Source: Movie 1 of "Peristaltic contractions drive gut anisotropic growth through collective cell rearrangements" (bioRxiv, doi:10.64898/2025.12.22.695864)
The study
The authors use the caecum, a pair of straight gut tubes that protrude from the main tract, to ask how the embryonic gut grows in length and width and whether its muscle movements have any part in this. They film dissected gut in organ culture at different ages.

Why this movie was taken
It is part of the basic description of caecal movement at different ages; a matching movie shows a later stage (E11). Here the caeca of an embryonic day 9 (E9) chicken embryo, still connected to the main tract, are cultured ex vivo in PDMS canals that prevent drift, at 38.5 °C. No drug or light stimulation is mentioned. Single panel, greyscale, filmed from above with a stereomicroscope; no fluorescent marker is described. The individual gut branches, bright lines and bright spots are not labelled. One image per second; the printed clock runs from 00 min 00 s to 09 min 57 s. No scale bar.

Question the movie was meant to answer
Do the caeca move at E9 and, if so, where, in what way and how often?

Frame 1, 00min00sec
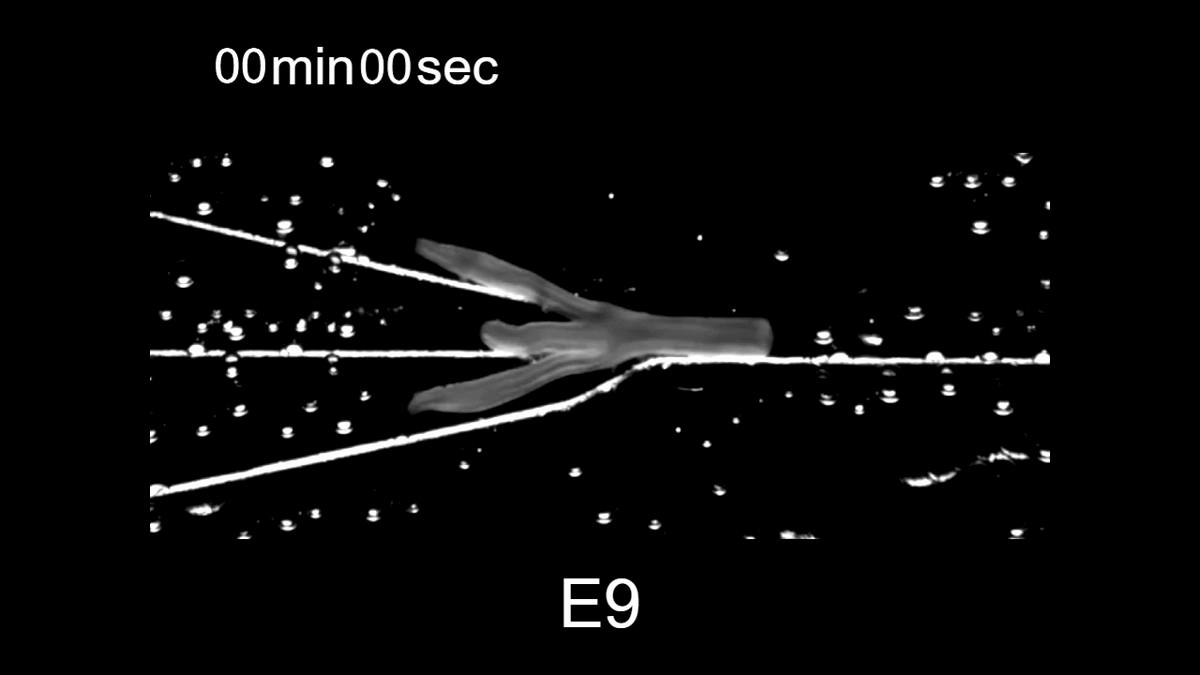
The three branches and shared trunk are best read as the junction of the embryonic hindgut. Two slender outer tubes, the paired caeca, flank a shorter, blunt middle branch, probably the cut ileum, and all three join a trunk that is probably the hindgut, also cut across. Each caecum is a blind epithelial tube wrapped in mesenchyme and young smooth muscle; the pale lines running along the branches probably mark the borders between wall and lumen.

In other work on chick gut at about this age, circular muscle is the main contractile layer and longitudinal muscle matures later [PMC12680748]. Excitation passes from one muscle cell to the next and drives rings of constriction that travel along the tube. These early waves are largely myogenic: at E9 tetrodotoxin leaves their rate, speed and depth unchanged [PMC5319669]. The experiment asks whether the E9 caeca already do this unprompted, where waves start, which way they travel and how often.

At time zero the wall is intact and all the branches are still joined. Both caeca are broader in their outer part and narrower toward the junction, which is their usual anatomy from E9 to E12 [PMC11903454], so this step in width need not mean that the neck is contracted. It serves as the baseline for detecting rings that come and go.

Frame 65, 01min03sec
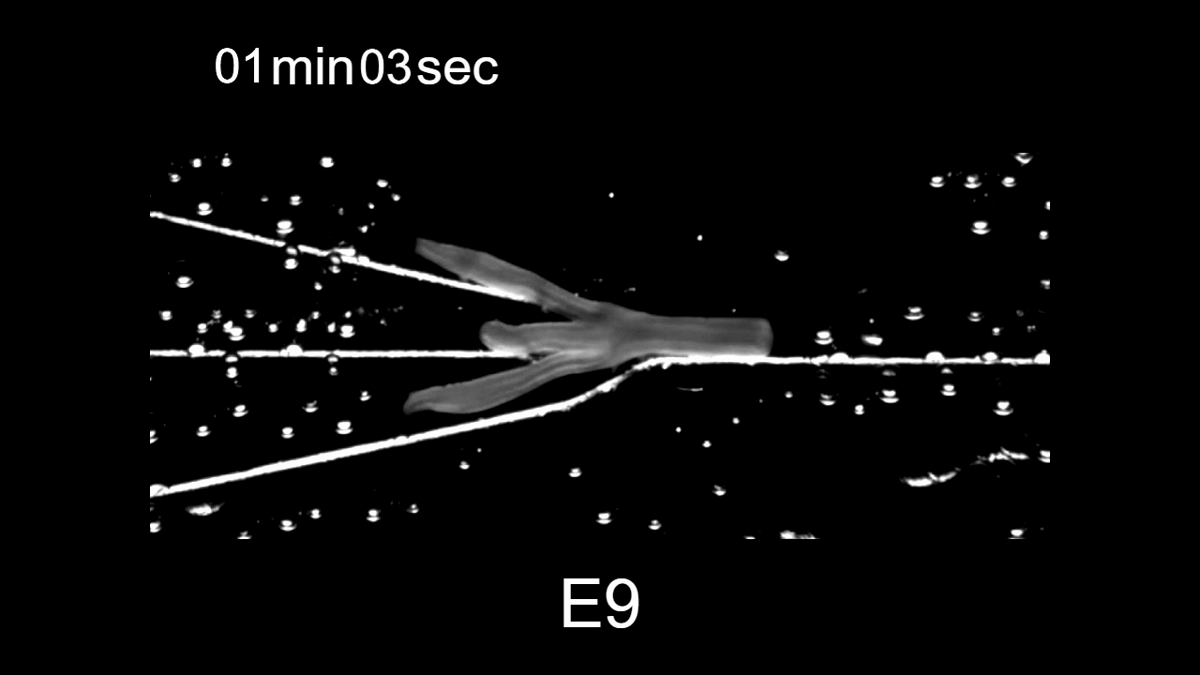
Circular muscle has just tightened at the junction end of one caecum, the one below the presumed ileum. From about 1 min 01 s its neck shifts and its tip is pushed outward, and by 1 min 03 s the outline begins to narrow some two thirds of the way back from the tip. The blind end keeps its own width, so it is being carried by the muscle behind it. A tube that narrows without losing tissue volume should lengthen there, which probably moves everything beyond the ring. The tip held its position until about 59 s, and a shift within seconds is too fast for growth.

The upper caecum contracted earlier. A shallow ring crept inward from just behind its blind end during the first 20 s. From about 24 s a second constriction began beside the junction and ran outward past the middle by 37 s, pushing that tip out by about a tenth of a caecal width. Both caeca are therefore active without stimulus, on different schedules so far, and both can start a wave at the junction.

The main tract moves too. A pale, slightly narrowed band spreads slowly along the ileum toward its cut end, and from about 46 s a fainter band in the hindgut moves toward the junction.

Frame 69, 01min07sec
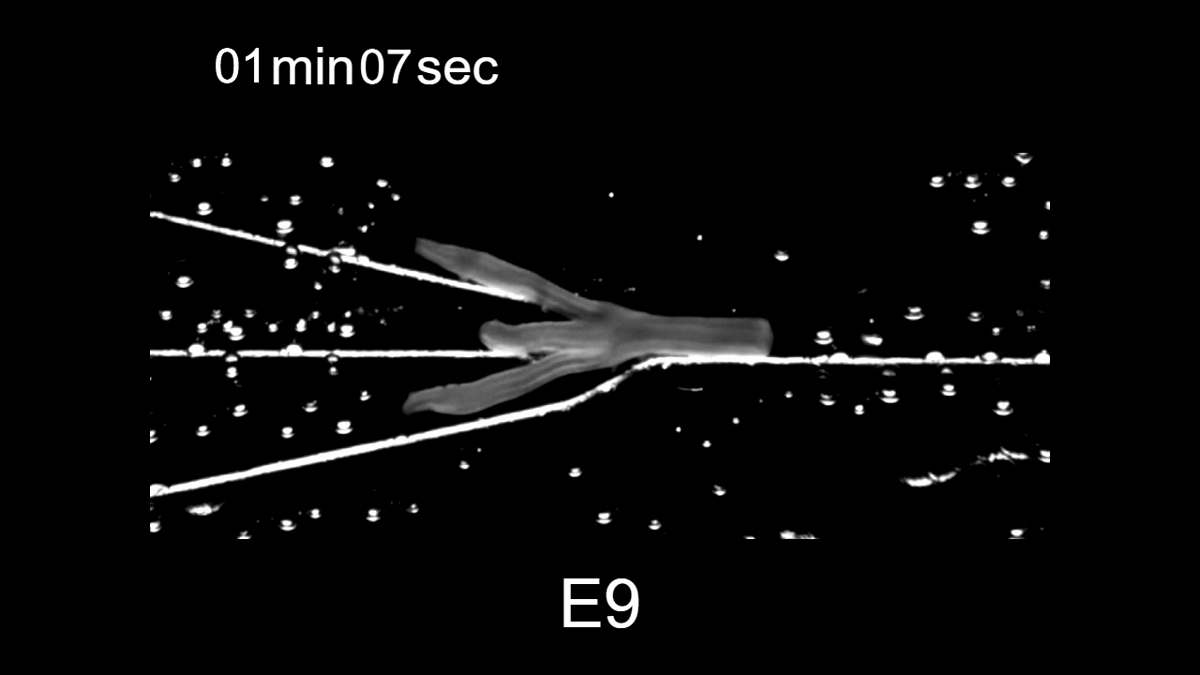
The ring in the lower caecum is travelling outward, from the junction toward the blind end. Over these four seconds the narrowing, about 5% of the local width, moves from the neck to roughly halfway along the organ, about a third of a caecal width per second. The muscle it has passed widens again as the ring moves on, so this is a moving constriction and not a squeeze of the whole tube.

The tip is carried further outward although its own outline hardly changes width. The tissue between ring and tip shifts together while the stretch under the ring lengthens, which makes a contraction of the blind end unlikely as the cause. Excitation is probably passing between neighbouring circular muscle cells, with shortening following it.

The upper caecum begins a separate, shallow dent in its outer wall just behind its blind end at about 1 min 05 s, so here the two caeca are active at opposite ends. The ileal band continues toward the cut end.

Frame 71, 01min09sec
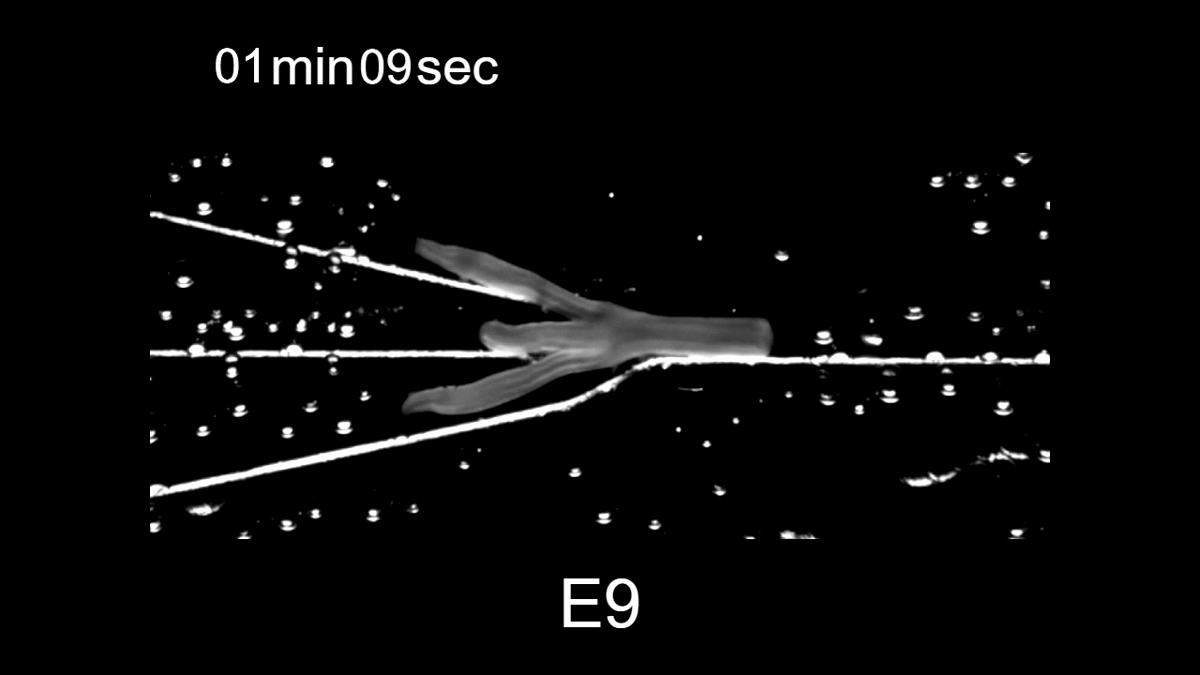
The constriction in the lower caecum is still moving from the junction toward the blind end, which confirms its direction. In these two seconds it passes from about the middle of the organ to some two fifths of its length from the tip, entering the broad outer part. There it shows as a paler band across the tube with a shallow dip in the ileum-facing wall, probably because the tightened ring packs the wall and inner tissue more densely.

Muscle ahead is recruited as muscle behind lets go, since the neck is already regaining its width. The dip shows mainly on the ileum side because the distal organ also swings slightly as the ring passes. The small notches already present on that wall are carried outward with the tissue; they are fixed surface features and do not mark the ring.

The upper caecum deepens the dent in its outer wall behind its blind end, still without moving its tip. The ileal band continues toward the cut end, and the faint hindgut band nears the junction.

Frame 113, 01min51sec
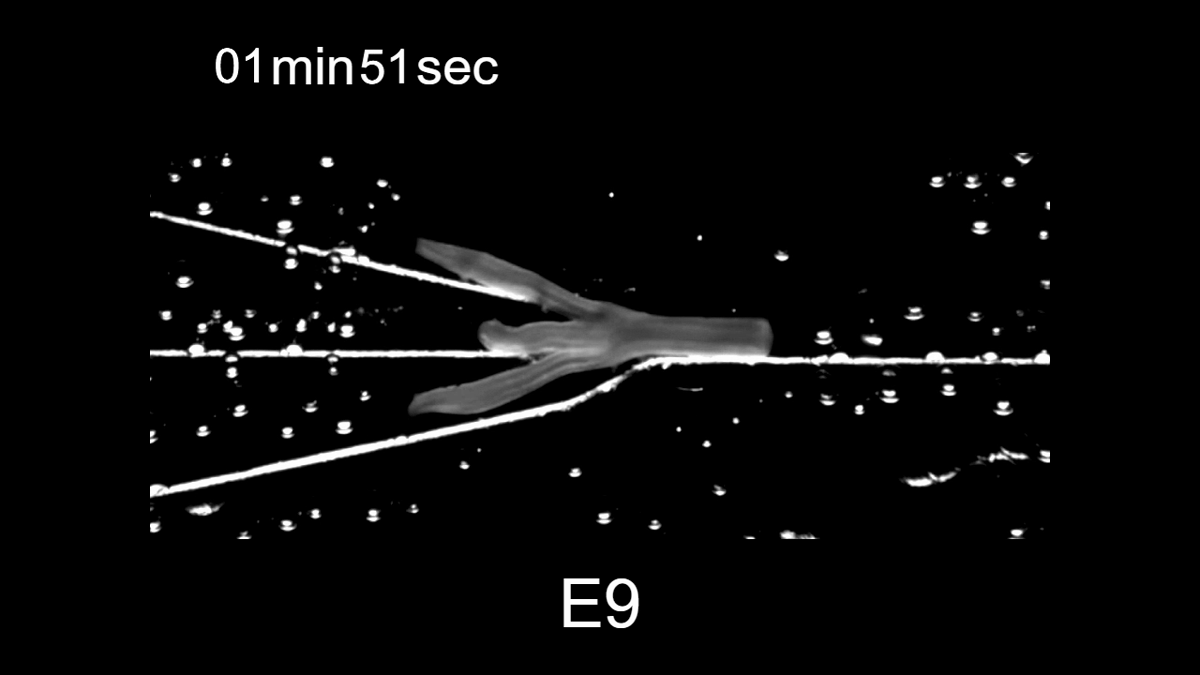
The ring in the lower caecum slows, fades short of the blind end, and the organ returns to rest. It crosses the broad part by 1 min 13 s, lies about a fifth of the length from the tip at 1 min 16 s and is then lost. It has therefore run most of the caecum, fast in the proximal part and much slower near the tip, where muscle may be less well coupled. In other work the caecal tips are the last part of the gut to gain circular muscle, only from about E8.5 [PMC12680748].

The tip reaches its furthest point at about 1 min 12 s, roughly a fifth of a caecal width out, then draws back quickly and creeps home by about 1 min 40 s. Contraction was quick and recovery slow, as expected if muscle force falls and the lengthened wall recoils passively.

The upper caecum's distal dent moves inward until about 1 min 18 s and seems to reappear faintly near mid-organ at 1 min 39 s to 1 min 49 s, so a weak ring probably crawls from its blind end toward the junction. In the ileum the slow band nears the cut end, which is pushed outward, while a second branch runs back toward the junction.

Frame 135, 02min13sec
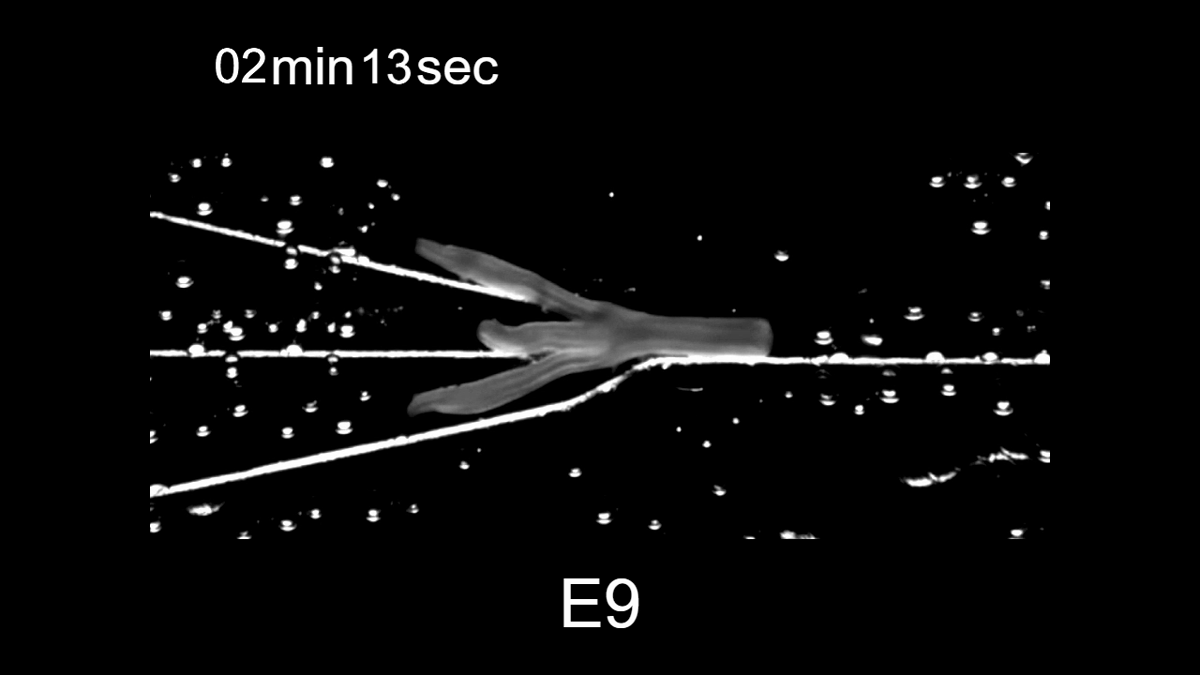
A new ring starts in the lower caecum, this time near the blind end and moving inward. It appears just behind the tip at about 2 min 01 s and creeps toward the junction at only about a twentieth of a caecal width per second, narrowing the tube by some 5%. The first wave entered from the junction, so this caecum can be excited from either end. The tip barely shifts, so a ring this close to the end pushes out little tissue.

The upper caecum makes a matching distal ring: its outer wall dents behind the blind end from about 2 min 06 s and the dent also moves inward. Two blind ends firing within about five seconds could mean coupling or chance.

Such distal sites are probably groups of excitable muscle cells, perhaps paced by their own recovery. The ileum remains active. Its first band has reached the cut end, which is at its furthest outward position, and another forms behind it. A faint band also appears in the hindgut.

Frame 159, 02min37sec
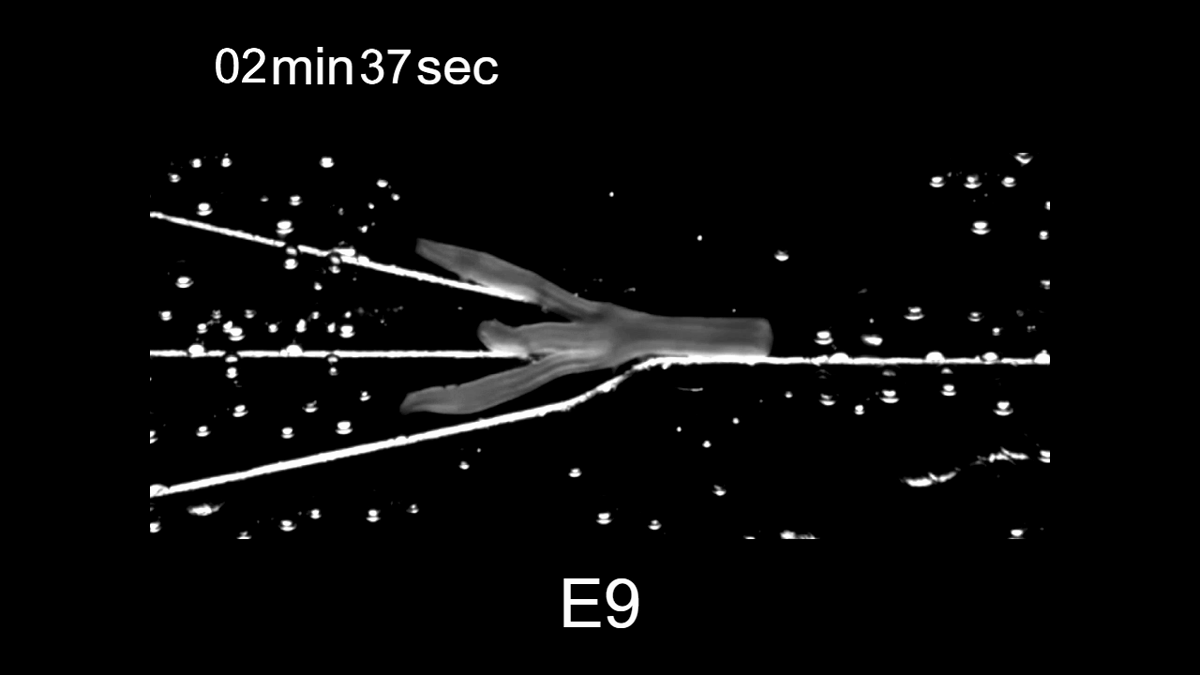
The inward ring in the lower caecum crosses the whole organ, first creeping and then running. Until about 2 min 25 s it stays within the outer quarter; it then accelerates, passes the broad part by 2 min 31 s and reaches the neck by 2 min 35 s, the last two thirds of the outline in only about seven seconds. It continues the ring that began behind the tip near 2 min 01 s, so no second discharge is needed.

The tip stays put while the ring is near it and moves outward only during the fast run, by about a fifth of a caecal width. As circular muscle narrows the long middle and proximal stretch, that stretch probably lengthens and pushes everything beyond it outward. The tip's outline keeps its width. The same push accompanied the first wave, which ran the other way, so tip advance reports a ring crossing the body of the caecum and not a squeeze of the blind end.

The upper caecum's distal ring creeps inward until about 2 min 25 s and becomes hard to follow, moving its tip only slightly. A further slow band moves along the ileum toward the cut end.

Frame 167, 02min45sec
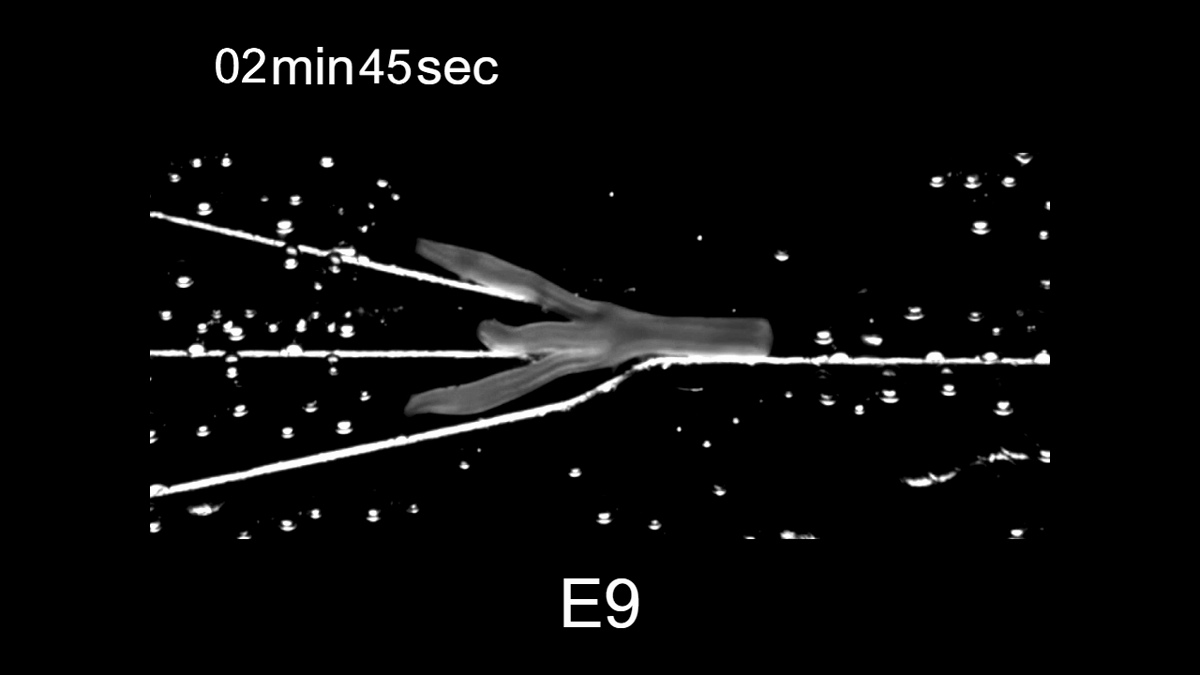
The lower caecum relaxes after the ring has reached its neck. The constriction passed into the narrow proximal part at about 2 min 35 s, and the outline behind it has already recovered its width. The blind end draws back toward the junction, losing roughly half its advance in these eight seconds while its own width stays the same. This fits muscle letting go along the organ and the lengthened wall recoiling passively.

The fading dips on the ileum-facing wall are the broad outer part swinging back, not a second ring travelling inward. The wave did not die out near the tip: it ran as far as the junction, where the lower neck tugs slightly on the base of the upper caecum. The upper caecum does not answer with a wave of its own, so arrival at the junction was not enough to excite its partner.

The ileal band continues slowly toward the cut end, and a faint pale band appears in the hindgut near the junction.

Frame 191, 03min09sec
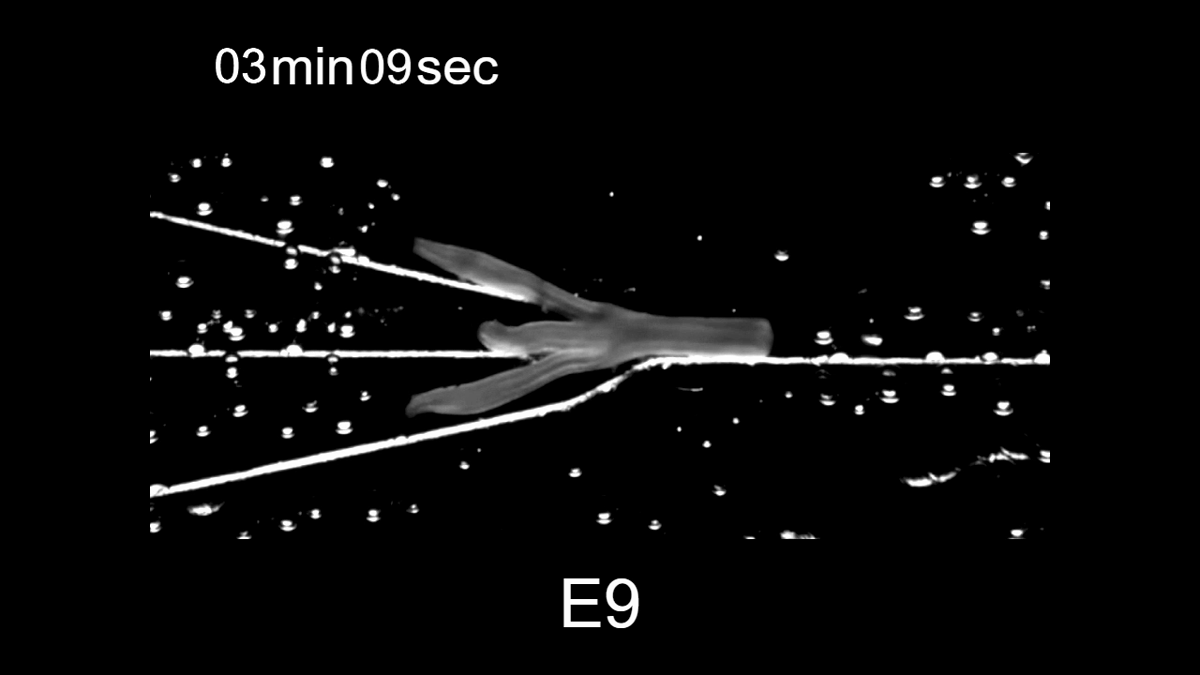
The lower caecum finishes its slow recovery and then starts another ring just behind its blind end. The tip hardly moves after about 2 min 49 s and stays slightly further out than at the start, probably from incomplete recoil. From about 3 min 05 s a shallow narrowing with a paler band appears behind the tip, too far out to push it.

The upper caecum begins a stronger contraction at the opposite end. Between about 3 min 05 s and 3 min 08 s its tip jumps outward by nearly a tenth of a caecal width, and its outer wall dips beside the junction. This repeats its first wave: muscle at the neck tightens, and the whole organ beyond it is pushed outward. The lower caecum shows no wave from its own neck now, so each caecum can fire its junction end independently.

A weak band in the hindgut has been moving away from the junction, and a new slow band begins in the ileum. With no scale to match their timing closely, neither can be named as the trigger.

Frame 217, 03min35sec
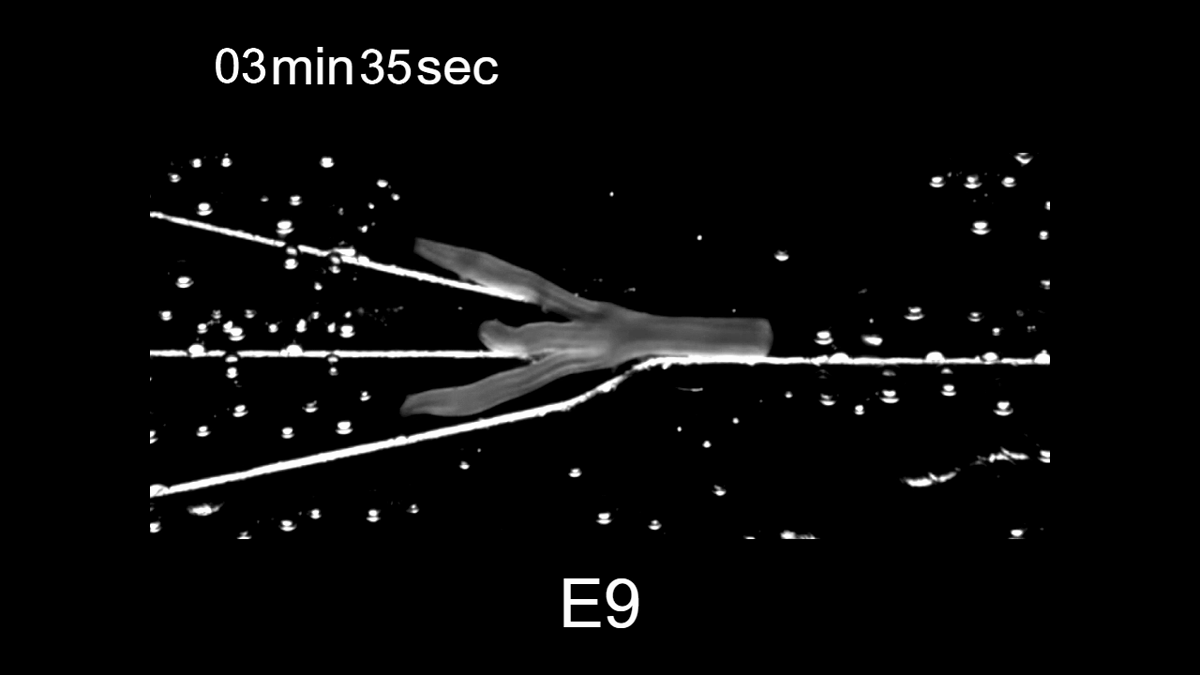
Waves run in opposite directions in the two caeca. In the lower caecum the ring that began behind the blind end creeps inward until about 3 min 29 s, then sweeps through the broad part between 3 min 31 s and 3 min 35 s, when it nears the neck. Its tip moves outward mainly during that fast sweep. The order is the same as in the previous cycle: a slow ring near the tip, then a rapid run that lengthens the body and pushes the tip.

In the upper caecum the constriction that began beside the junction runs outward, crosses the middle by about 3 min 15 s and slows and fades past mid-organ by 3 min 20 s. Its tip stays extended and only slowly settles. From about 3 min 19 s a separate shallow ring dents the outer wall behind that blind end and moves inward, so this caecum too has initiation sites at both ends.

The change of pace near the tip occurs in both directions of travel, which suggests a lasting difference in the muscle there, perhaps weaker coupling, rather than a feature of one discharge. Slow bands continue in the ileum.

